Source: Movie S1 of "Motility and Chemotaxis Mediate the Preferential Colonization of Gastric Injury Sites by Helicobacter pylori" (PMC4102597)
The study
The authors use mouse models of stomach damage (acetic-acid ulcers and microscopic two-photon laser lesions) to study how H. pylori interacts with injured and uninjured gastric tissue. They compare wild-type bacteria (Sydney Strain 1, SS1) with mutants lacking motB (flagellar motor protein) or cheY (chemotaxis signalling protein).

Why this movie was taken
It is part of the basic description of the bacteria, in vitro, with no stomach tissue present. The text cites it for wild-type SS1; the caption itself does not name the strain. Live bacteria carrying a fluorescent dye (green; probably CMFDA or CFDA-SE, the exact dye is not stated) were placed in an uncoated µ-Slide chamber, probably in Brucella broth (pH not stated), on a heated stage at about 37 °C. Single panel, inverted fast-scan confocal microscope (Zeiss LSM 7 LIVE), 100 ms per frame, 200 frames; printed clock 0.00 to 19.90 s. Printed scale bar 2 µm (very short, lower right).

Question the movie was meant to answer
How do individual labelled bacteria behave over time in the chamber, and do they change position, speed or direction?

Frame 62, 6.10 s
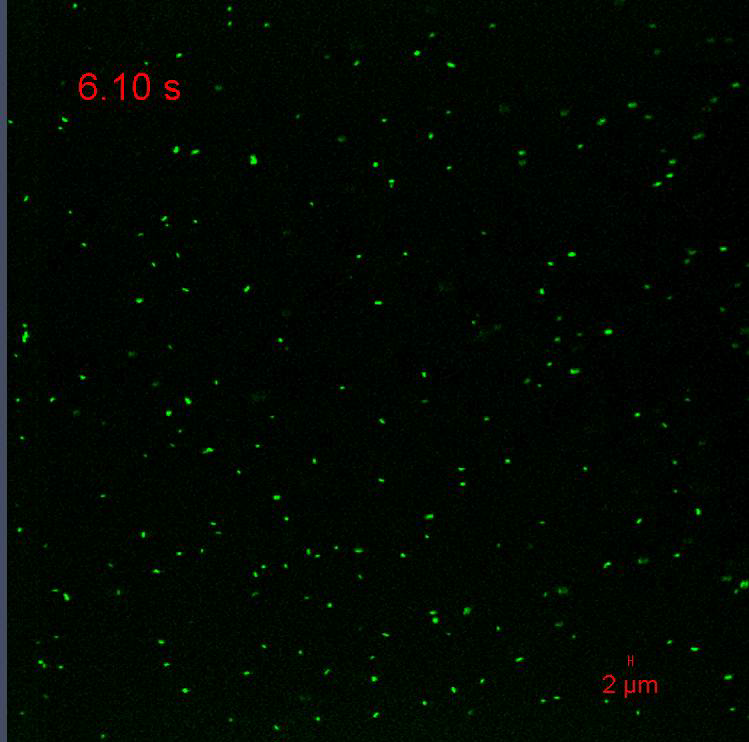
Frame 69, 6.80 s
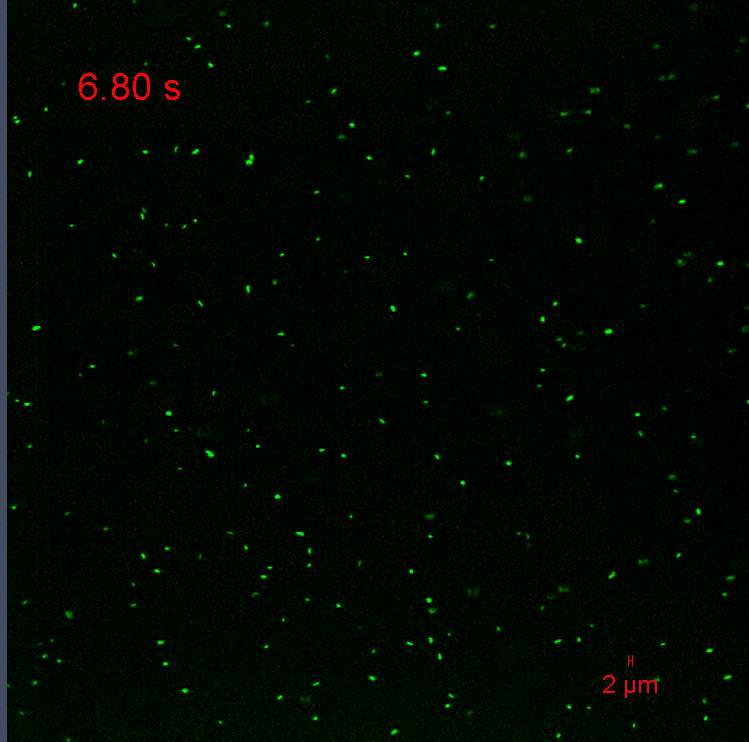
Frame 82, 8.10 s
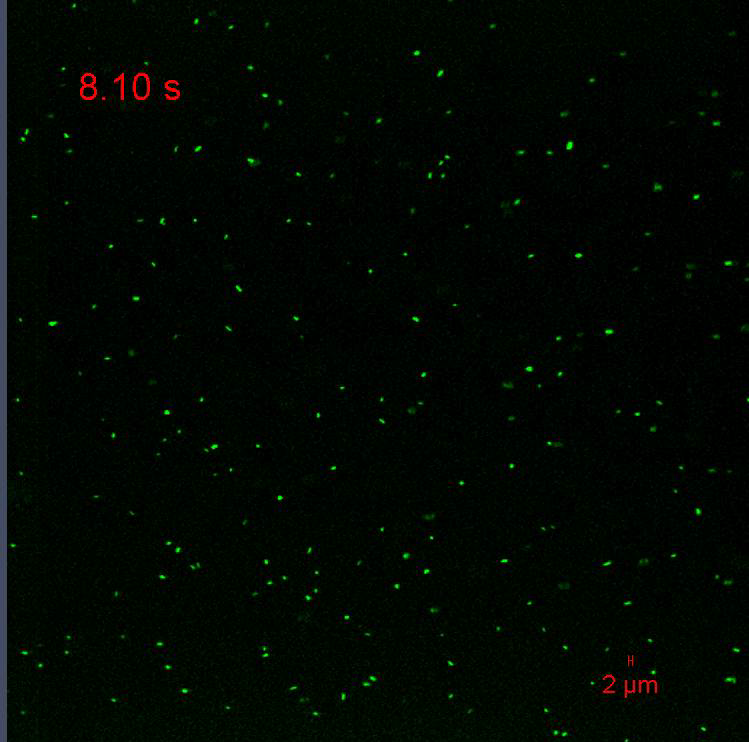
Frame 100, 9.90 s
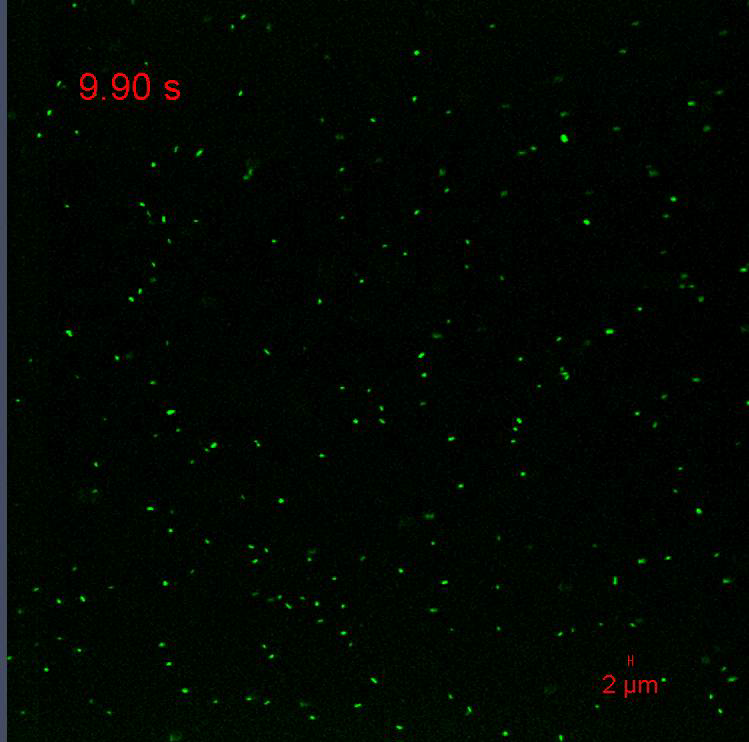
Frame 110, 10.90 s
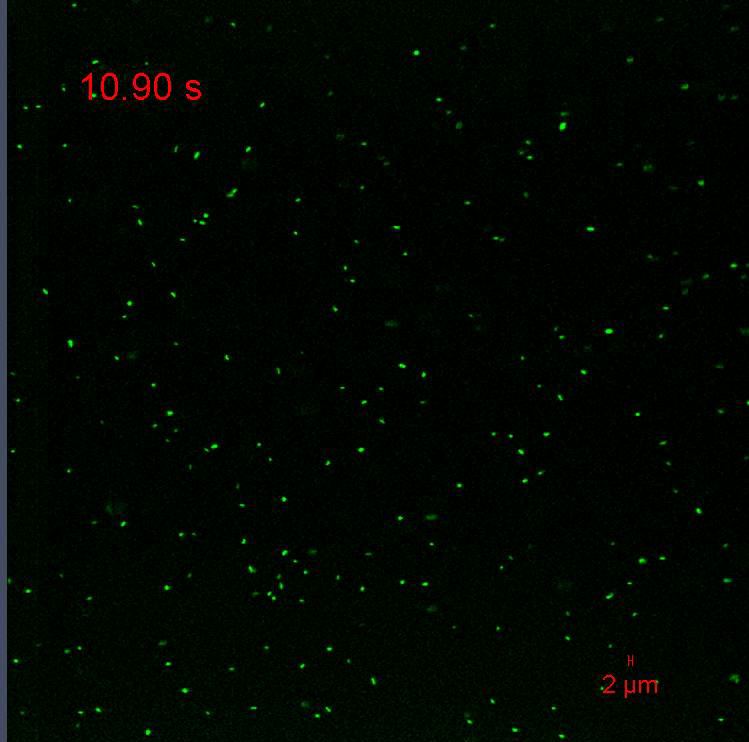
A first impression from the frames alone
A slow circling cell appears to park for about 2.5 s, then resumes the same clockwise circuit. Seen on the contact sheets: a rod advances at about 5 µm/s, holds nearly one position from about 8.7 to 11.2 s, then moves off at about 7-8 µm/s and continues clockwise. It makes another loop about 9 µm wide and seems to slow again at about 14.5-16.4 s on the same side of the loop. Resuming with the same handedness and no back-up fits a motor pause, brief loss of flagellar bundling or transient surface attachment better than a motor reversal. Slowing near the same place twice could mean a sticky patch or a local obstacle. Which cause applies is inference.

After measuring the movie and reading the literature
A circling stomach bacterium stops, then carries on
One labelled H. pylori cell really does stand still for about 2.2 seconds and then swims on round a clockwise loop, but stopping is a behaviour the source paper already counts, and this movie cannot show whether the cell stuck to a wall or its motors paused.

What caused the stop cannot be tested here: flagella are unlabelled, height above the wall was not measured, and 10 frames/s is too slow to see motor-driven wobble. What can be tested is whether one cell stopped and went on, and it did.

Most turning cells in this movie curve clockwise on screen, 195 of 221 tracks. One of these cells, followed without a break from frame 62 to the end, arrives at about 7 µm/s, stays within about a quarter of a micrometre (SD per axis) from about 8.8 to 11.0 s, then speeds up to 8-12 µm/s and loops clockwise. It stays in focus. The reader's observation stands, with two corrections: the lap is 13-14 µm across, not 9, and the cell leaves faster than stated.

The interpretation fares less well. The sticky-patch idea is not supported: later slow points lie 4 µm or more away, and two brief visits by other detections show no stop. That second point corrects my earlier statement that the site had no visitors. A lasting reversal is unlikely, since in H. pylori near glass it swaps the sense of circling (PMC7834020). But the approach was only 13-27° clockwise, so "same sense before and after" is weak for this cell. Over all candidate stops, 16 of 17 assessable ones kept their sense; with clockwise so dominant, about 79% would by chance.

Brief attachment or a motor pause remain. The paused cell is intermediate: 10 of 141 windows from freely jiggling cells spread as little by fitted diffusion, and 16 of 160 from stuck cells spread as much. By position spread, 18% of free windows are as tight, and the 40-50° body turn is common by chance. I favour attachment at 45%, motor pause at 30%.

Among 29 candidate stops in 1,534 cell-seconds, only two lasted 2.2 s: this one and track 275. The 29 were displayed but not scored one by one, so the number is rough. The paper's other movie shows beads and cannot test it.

The source paper already reports stopping as a wild-type trait, 0.13 per second, and plots speed dips and stop counts in Figure S2. Pauses in curved near-surface swimming are described for Pseudomonas (PMC5155295). What remains new is the length of one stop and the loop that followed: real, but ordinary.

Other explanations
1. Motor stop or very slow rotation, cell free near a wall: about 30%. For: the free windows above, and this cell's speed varies 2-12 µm/s throughout. Against: confinement in the lowest 7-18% of free windows.
2. Flagella working against each other, bundle loss, or rapid forward/back switching with no net movement: about 17%. For: wild-type H. pylori reverses. Against: no back-and-forth larger than static-cell noise (0.61 against 0.55-0.57 px). Sub-frame switching is invisible.
3. A single lasting change of flagellar direction: about 3%. Near a wall it should swap the turning sense (PMC7834020). The cell turns clockwise afterwards, and weakly so before (13-27°), so this is unlikely rather than excluded. Across candidate stops, 16 of 17 assessable ones kept their sense, but clockwise dominates anyway (195 of 221 turning tracks), so about 79% agreement is expected by chance; this count is weak evidence.
4. Fixed sticky patch or obstacle: about 3%. Slow points on later laps lie elsewhere, 4 µm or more from the pause site. The blurred neighbour is about 7 µm away.
5. Artefact: about 2%. Unbroken track, steady intensity, no repeated frames.

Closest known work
Nearest: PMC4102597 (source; opened by keyword passages, Figs S1, S2, 9 and S8 viewed): same organism, set-up and stopping class. What is left as new: one event's length (about 2.2 s) and the clockwise loop after it.
PMC7834020 (Antani 2021; opened passages): H. pylori near glass circle clockwise as fast pushers and anticlockwise as slower pullers, viewed from the bulk fluid; reversals swap the sense. Differs: no passage returned describes a pause. The viewing side of Movie S1 is not stated, so I use only the swap, not the absolute sense.
PMC5155295 (P. aeruginosa near glass and cells; opened passages): curved wall paths segmented into clockwise, anticlockwise, linear and pause sections. Differs: organism.
PMC11237671 (H. pylori biofilm initiation; opened passages): links anticlockwise flagellar rotation to biofilm initiation and discusses attachment. Differs: no single-cell release in the passages read.
PMC10058440 (review; opened passages): run-reverse-reorient; cells stuck in mucin while flagella rotate. Differs: gel.
PMC11634455 (review; opened passages): no pause passage returned.
PMC9198570 (Rhodobacter stopping flagellum; abstract only): a true motor stop with reorientation.

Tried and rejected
- Cell swap: rejected.
- Same sticky spot twice: not supported.
- My own claim that no other cell visits the site: withdrawn; two brief visits.
- "Floor" attachment and reading the absolute turning sense as pusher mode: withdrawn, because the viewing side is unstated.
- Body tilting up in the pause, from a rounder outline: rejected. Elongation 1.28 in the late pause against 1.34 in all running frames and 1.25 in obliquely oriented ones.
- Simulated free diffusion at D = 0.2 gave p = 0.025, but real free cells gave 0.07-0.18, so no exclusion is claimed.
- Track 417 was a linking error, so automatic counts are rough.
- A check returned nothing; rerun as a check.

